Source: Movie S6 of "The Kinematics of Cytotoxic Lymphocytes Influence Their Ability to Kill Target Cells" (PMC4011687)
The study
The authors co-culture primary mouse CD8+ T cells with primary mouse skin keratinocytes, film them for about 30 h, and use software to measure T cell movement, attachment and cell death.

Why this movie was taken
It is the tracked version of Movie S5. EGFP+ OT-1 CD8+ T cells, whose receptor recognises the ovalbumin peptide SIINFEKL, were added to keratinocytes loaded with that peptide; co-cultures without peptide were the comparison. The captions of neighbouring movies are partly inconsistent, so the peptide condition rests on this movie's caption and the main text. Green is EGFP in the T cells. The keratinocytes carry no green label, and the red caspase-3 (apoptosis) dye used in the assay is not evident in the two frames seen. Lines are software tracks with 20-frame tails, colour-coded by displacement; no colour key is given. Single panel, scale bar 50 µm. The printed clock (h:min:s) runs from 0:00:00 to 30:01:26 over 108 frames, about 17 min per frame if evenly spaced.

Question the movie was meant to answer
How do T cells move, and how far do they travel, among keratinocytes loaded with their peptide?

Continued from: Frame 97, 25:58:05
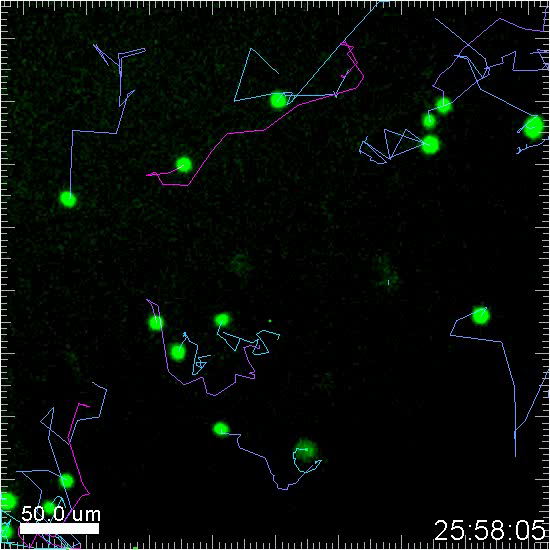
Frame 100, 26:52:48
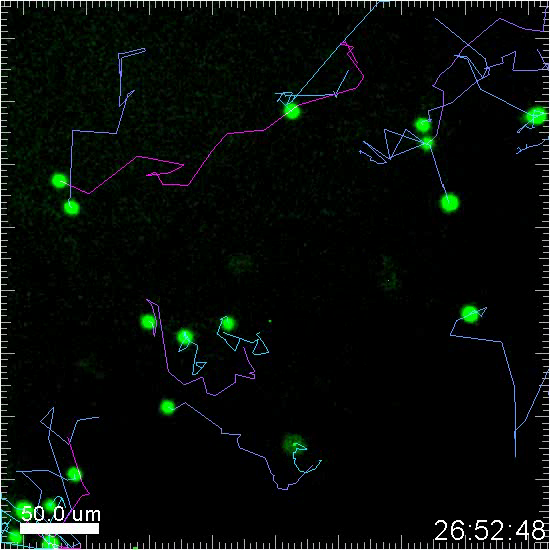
The T cells make contact, exchange places and separate, so the upper-right trio is another temporary meeting. The cell that had stopped beside the pair leaves within 19 min, moving about 27 µm, then holds before shifting 12 µm farther. The pair closes until its cells nearly touch, at about 8 µm. As tracked, the rear cell then passes its companion and occupies almost the spot the departing cell left, in line with a favoured local site (antigen, adhesion or keratinocyte borders) more than attraction to that particular cell.

The long-distance runner resumes at about 1.6–2.2 µm/min, comes within 14 µm of the slow upper-left cell and, as tracked, ends about 19 µm away on its far side; an identity switch is possible. Its earlier slowing was therefore a brief search, not a lasting stop.

The former lower pair widens to about 83 µm as one cell runs 29 µm, then slows. Several others, including the mid-field three, stay local. No keratinocyte killing is visible.

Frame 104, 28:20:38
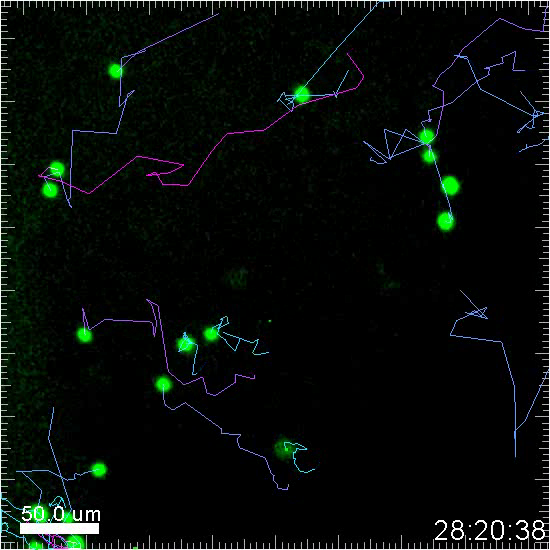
The T cells turn another hold into a run. The lower-right cell hovers until 27:33, moves about 26 µm by 27:56, then vanishes just as an extra cell joins the upper-right group. It probably ran in, 44–65 µm in 24 min, and its track ended. The four now form a loose file with gaps of about 12–23 µm, as if sharing a keratinocyte border, a local target or mutual attraction.

In the upper left, the runner and its slow neighbour separate to about 25 µm, close to near contact (8 µm) by 27:56, then part to 14 µm, a brief encounter rather than arrest. A newcomer enters from the top at about 2.4 µm/min and turns onto a route used earlier, again supporting a persistent guide. The mid-field three lose a member, which leaves by about 28 µm and then shuttles, while the remaining two close from 28 to 17 µm.

One right-edge cell disappears after shifting 20 µm; exit or loss is possible. In the companion caspase-dye movie the keratinocytes already positive stay so, and no clear new death appears.

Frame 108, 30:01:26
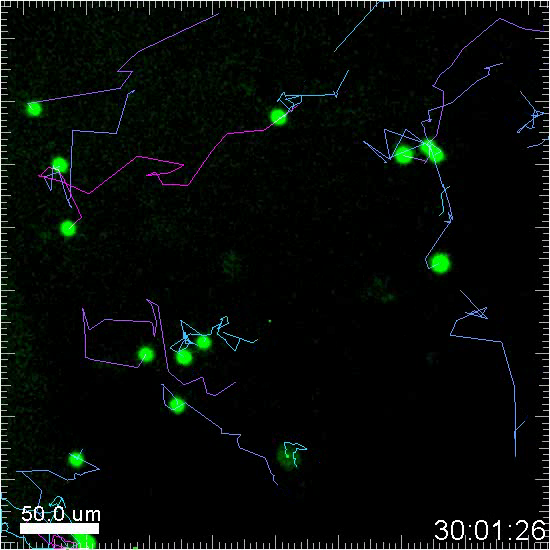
At 30 h, the T cells still form and end contacts, so antigen has not visibly brought lasting arrest. The upper-left runner and its neighbour nearly touch at 28:43, stay close until 29:09, then part to about 41 µm, with one moving roughly 27 µm. In the upper-right file, the end cell leaves by about 29 µm by 29:09 and then slows; between 29:36 and 30:01 another disappears as an extra cell joins the pair. It probably ran there, 39–45 µm in 24 min.

The mid-field pair touches and separates repeatedly while another cell runs about 30 µm toward it. Short synapses or local attraction fit both.

The newcomer does not follow the earlier route but runs about 60 µm off it, weakening my inference of a persistent guide there. The lower-left crowd thins, through exit or loss. Movement has not excluded killing: the companion movie shows at least five keratinocytes caspase-positive by now, with one blurred T cell still on the cell the lower pair had occupied. Whether peptide altered motility requires the no-peptide comparison.

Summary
EGFP+ OT-1 CD8+ T cells search for targets among peptide-loaded keratinocytes. When the receptor binds SIINFEKL on H-2Kb, it can trigger arrest, synapse formation and killing. Over 30 h these cells alternated between runs and holds. An early file converged within 46 min, one member covering about 140 µm in 32 min, but the gathering had mostly scattered by 2:01. A second wave gathered around 5:06–5:21 and also dispersed. Between 6:09 and 7:58 one cell ran about 260 µm in 110 min. Motion was quieter near 9:49 and freer again by 17:23. Some cells held for hours: one in the upper right for about five before shifting after 20:53, and a lower pair from about 11:21 until it came apart by 25:05. Brief encounters continued to the end. This rendering hides keratinocytes and the caspase dye, but the companion movie of the same field shows them. A mid-field keratinocyte that T cells had gathered against rounded by 10:50 and turned caspase-positive by 12:08. The keratinocyte under the lower pair turned between 21:09 and 21:26, as the pair began to loosen. At least five were positive by 30 h. Keratinocytes filmed without T cells show little death (Movie S4), so T cells are the likely cause, but no lethal hit is seen.

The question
Partly answered. The T cells move by stop-and-go migration: local wandering within about 20 µm, holds of minutes to hours, and runs of tens to over 200 µm, reaching roughly 4 µm/min. Most steps are small: well-separated cells move a median of about 4 µm between frames, and about one step in ten exceeds 17 µm, a figure that misses the fastest steps. The 6:08:38 tracks show long runs beside confined paths; 15:31:41 and 24:12:58 show both persisting, and 30:01:26 shows no general arrest. Intervals of about 14–32 min hide turns, so path lengths and speeds are minimum estimates. Identity switches and fast cells leaving the field further bias distances, and the track code has no key. Some shifts are passive, such as T cells carried by a keratinocyte, and unlabelled bodies sometimes move tens of micrometres too. The movie cannot show whether peptide slowed the cells or which holds marked antigen recognition; that needs the no-peptide comparison.

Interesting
1. T cells reuse routes and stopping places: successive cells turned alike by 7:58, and a neighbour followed a runner after 20:53. Keratinocyte borders or deposited trails could guide them. Reuse is moderately certain, the cause is not, and one late newcomer ignored an earlier route. Label keratinocyte membranes, film every 1–2 min, and compare overlap with randomised tracks and inert beads.

2. The longest T cell hold ends with target death, then one-sided release: the pair sat on one keratinocyte at least ten hours, it became caspase-positive, and one T cell left about three hours later while the other stayed. In related co-cultures, perforin-competent T cells killed E7-expressing keratinocytes after about 13 h of attachment [PMC5814191]. The sequence is clear in the companion movie; that the pair caused the death is probable, not shown. Image calcium and granules at this contact, with perforin-deficient T cells as control.

3. T cells in view fall from nearly 30 to about 15, while apparent width rises from about 7 to 9 µm. Several lose EGFP in place among T-cell-sized bodies in the companion movie, so death explains part of the loss, with exit the rest. In similar cultures over 85% of T cells alone survive 30 h, and T cell loss accompanies target loss [PMC5520949]. The fall is fairly certain; growth is doubtful because EGFP is saturated. Use a T cell death dye, wider z-stacks and unsaturated imaging.

